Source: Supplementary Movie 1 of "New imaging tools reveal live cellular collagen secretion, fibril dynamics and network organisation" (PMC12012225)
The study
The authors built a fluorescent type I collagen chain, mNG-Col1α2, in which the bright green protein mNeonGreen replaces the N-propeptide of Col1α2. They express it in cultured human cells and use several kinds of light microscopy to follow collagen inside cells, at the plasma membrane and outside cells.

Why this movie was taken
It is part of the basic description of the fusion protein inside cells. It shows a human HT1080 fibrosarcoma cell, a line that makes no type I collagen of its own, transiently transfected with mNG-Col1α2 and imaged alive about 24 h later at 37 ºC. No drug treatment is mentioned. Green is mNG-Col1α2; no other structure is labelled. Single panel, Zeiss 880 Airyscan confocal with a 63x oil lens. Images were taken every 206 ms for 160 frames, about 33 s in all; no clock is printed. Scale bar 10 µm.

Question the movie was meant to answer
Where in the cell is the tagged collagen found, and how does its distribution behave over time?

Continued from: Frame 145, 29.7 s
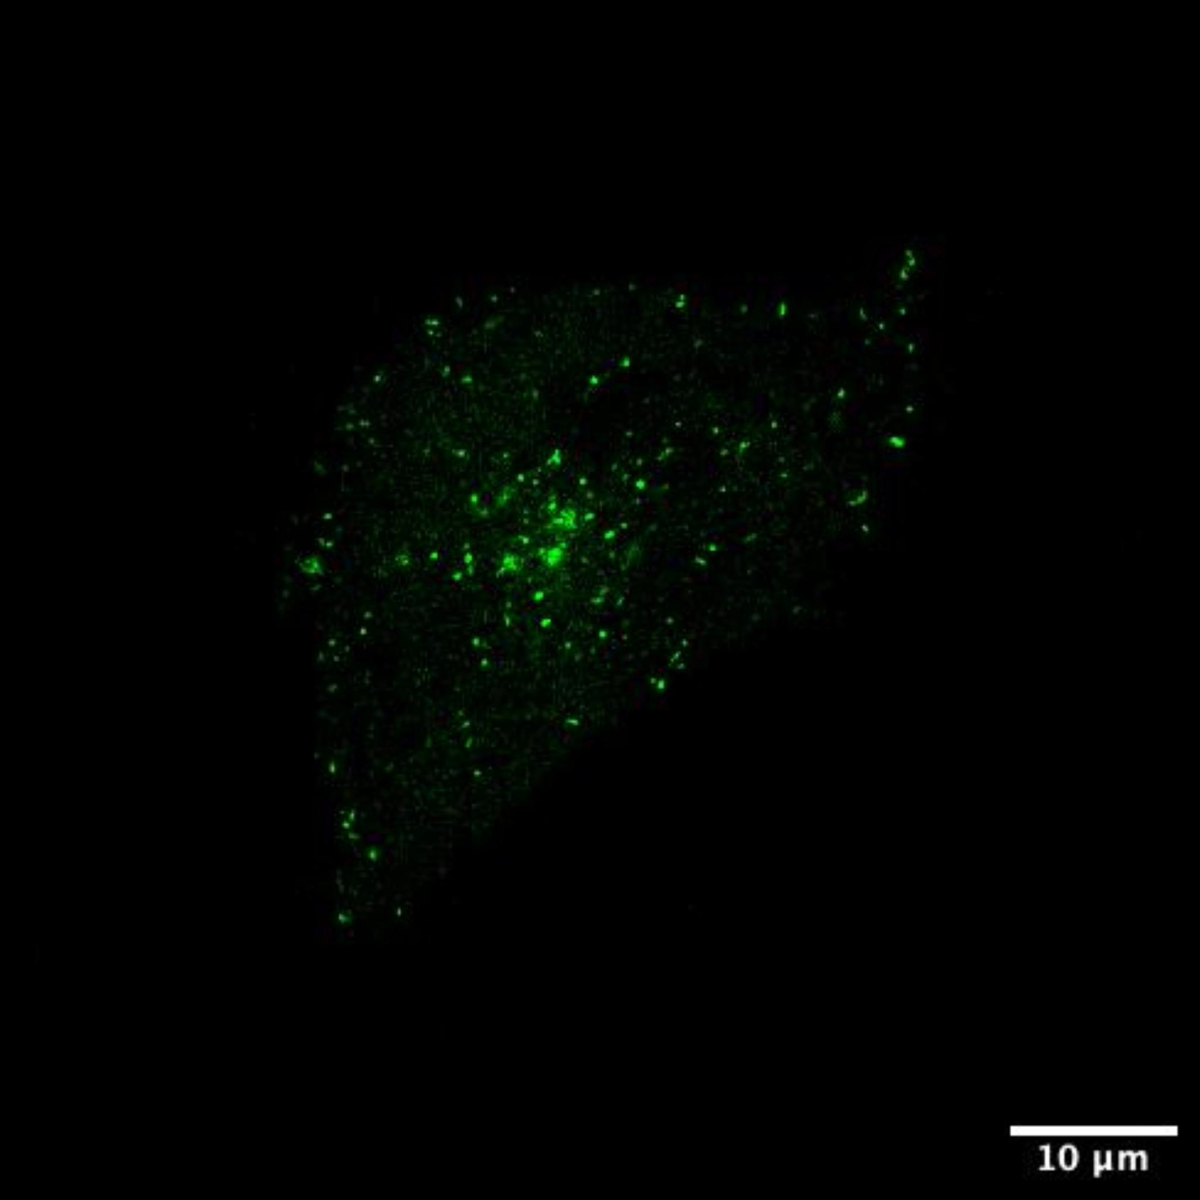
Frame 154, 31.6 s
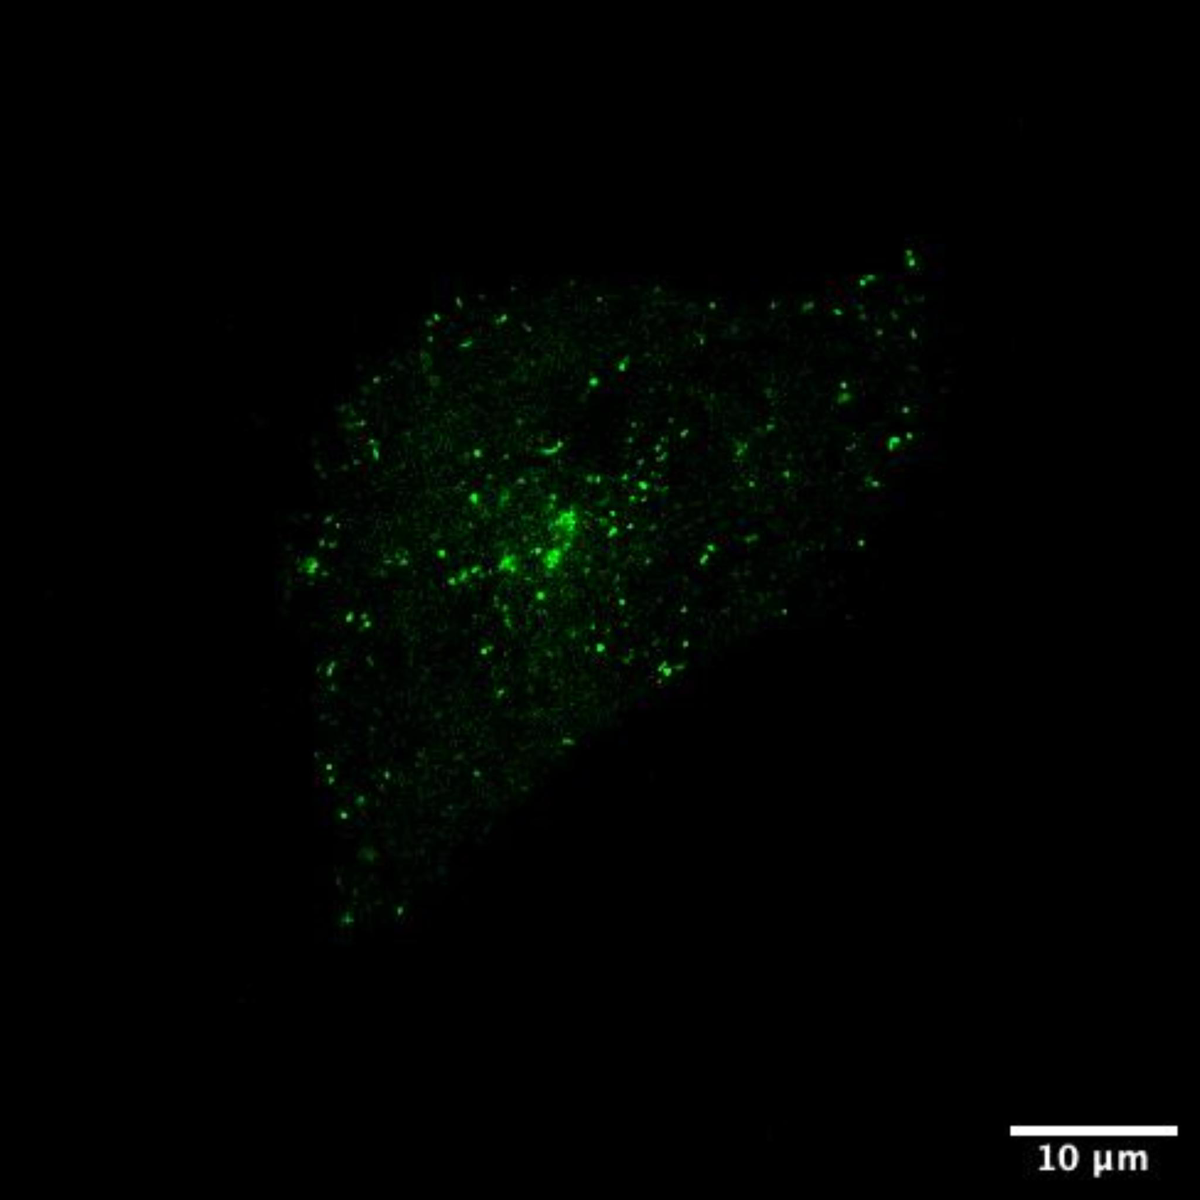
The cell completes some of its longest mNG-Col1α2 runs here. Below the cluster, the carrier that came in from near the concave edge passes beneath the central bodies without joining them, having travelled about 8 µm in 4.5 s (roughly 1.8 µm/s). A second punctum, coming inward from the direction of the lower extension, covers about 5 µm in 2 s in all and stops abruptly by 31.0 s. Such long, nearly straight runs are hard to explain without motors on microtubules. Outward runs remain about twice as frequent as inward ones.

Just above the cluster, an upright signal turns sideways within about 0.6 s and lengthens into a curved streak of roughly 1.3 µm without leaving its place, with a brighter knob at one end. A flexible tubule held there fits; a short carrier with a vesicle at its tip could look the same.

Beside the cluster, toward the grainy patch, contacting puncta draw into one compact signal by 30.9 s, then spread into a short row, again favouring contact over fusion.

The curved carrier in the far lobe stays close to the outer margin and dims. A nearly stationary punctum below the cluster fades in place, and one in the lower extension becomes faint and broad by 31.4 s. Loss of focus is likely; exocytosis cannot be excluded.

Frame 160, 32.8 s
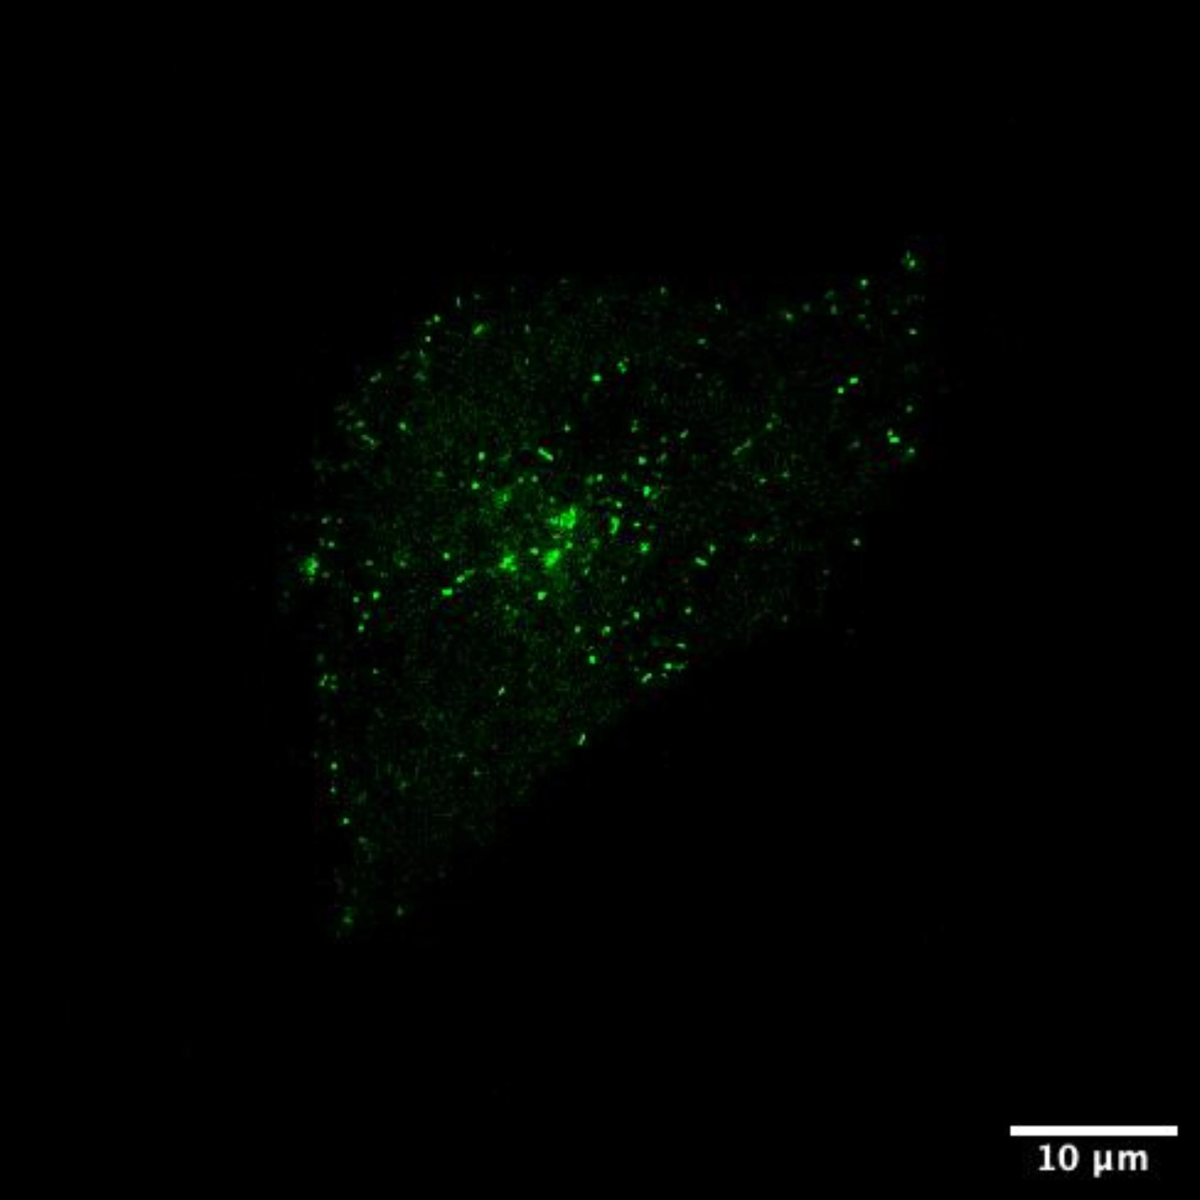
The cell appears to release a vesicle from a tubular mNG-Col1α2 carrier. Above the cluster, the curved streak with its bright end separates within a single 0.2 s step into a straight rod about 1 µm long and a compact punctum. The rod stays in place while the punctum runs outward, ending about 2 µm away by 32.8 s. Fission of a tethered tubule, with the freed part carried off by a kinesin, fits well; a vesicle that had only been touching the rod's end would look the same. The streak was therefore probably not one lasting structure.

Beside the cluster, the short row compacts again, then resolves by 32.6 s as a bright punctum moves outward, making lasting fusion less likely. Below it, another bright punctum travels about 0.9 µm toward the concave edge at 0.7 µm/s. At that edge, clumped signal spreads into separate puncta as one slides about 1 µm along the margin.

Over 33 s, radial runs led outward about twice as often as inward, so most visible traffic fits secretory carriers leaving a central source, with a smaller return flow that could be endolysosomes or reversing carriers. Secretion is not demonstrated, and without organelle markers neither the hub nor the vesicles can be identified.

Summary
This HT1080 cell holds mNG-Col1α2 in anchored central bodies, mobile vesicles and a faint, grainy pool that may be ER. Three large bodies kept their places from 0.0 to 32.8 s, as expected of a Golgi or endolysosomal hub. Around them, vesicles ran along paths radiating from the hub and along the margins, mostly at 0.6–3 µm/s. Radial runs led outward about twice as often as inward: of those with net travel above 1 µm, about 140 went out and 60 in. The bias was absent in the first 1.7 s and again around 12–16 s, when both directions balanced.

Individual carriers ran far: one moved about 4 µm inward by 18.4 s, another crossed about 8 µm beneath the hub at 26.4–30.9 s. Stops were often reversible, as at the concave edge by 23.1 s and beside the cluster at about 27 s. Vesicles repeatedly met and parted without clear lasting fusion. At 31.7 s a streak above the hub separated into a static rod and a departing punctum, possibly fission. Signal in the hub region fell by nearly a fifth while the periphery kept its level, which fits net export, although the hub leaving focus would look similar. Secretion was not resolved.

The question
The movie answers this partly. It shows clearly where the tagged chain lies: in central bodies, in puncta and short elongated carriers throughout the cell and along its margins, and in a faint diffuse pool (0.0 s). It also shows the behaviour clearly: the bodies stay put while the vesicles around them make directed runs, pauses and reversals, predominantly outward. Microtubule dependence comes from companion movies of the same study, where carriers barely move once colchicine has removed the microtubules. This movie does not identify the compartments, because no organelle is marked, and a single plane lets vesicles leave focus. Thirty-three seconds is also too short to follow cargo from ER to release.

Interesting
1. A minority of carriers return inward (7.4, 11.6–18.4, 28.1–31.6 s). They may be endolysosomes, perhaps because chains lack α1 partners, or secretory carriers reversing. The two-to-one outward bias is well supported; the cause of the return flow is a guess. Co-imaging LAMP1, Rab7, Rab6 and a Golgi marker, with and without co-expressed α1(I), would help, and inhibiting dynein or kinesin separately would test what sets the bias.

2. Long-lived marginal sites. Puncta at the far-lobe margin and near the lower extension's tip occupy nearly the same spots throughout, and signal at the grainy patch builds up from about 5 s. In other cells, post-Golgi carriers, including those with collagen X, release cargo at hotspots beside focal adhesions (PMC6605799), so these could be such sites, tethers or surface-bound collagen. Persistence is fairly certain; identity is not. TIRF, an adhesion marker and surface anti-mNeonGreen staining without permeabilization would distinguish them.

3. Contacts and separations (3.3–9.5, 18.4–19.6, 28.1–32.8 s). Shared tracks, tethering, transient fusion or tubule fission could explain them. Contact is moderately certain because resolution is limited. Faster volumetric imaging and photoactivated cargo would test content exchange.

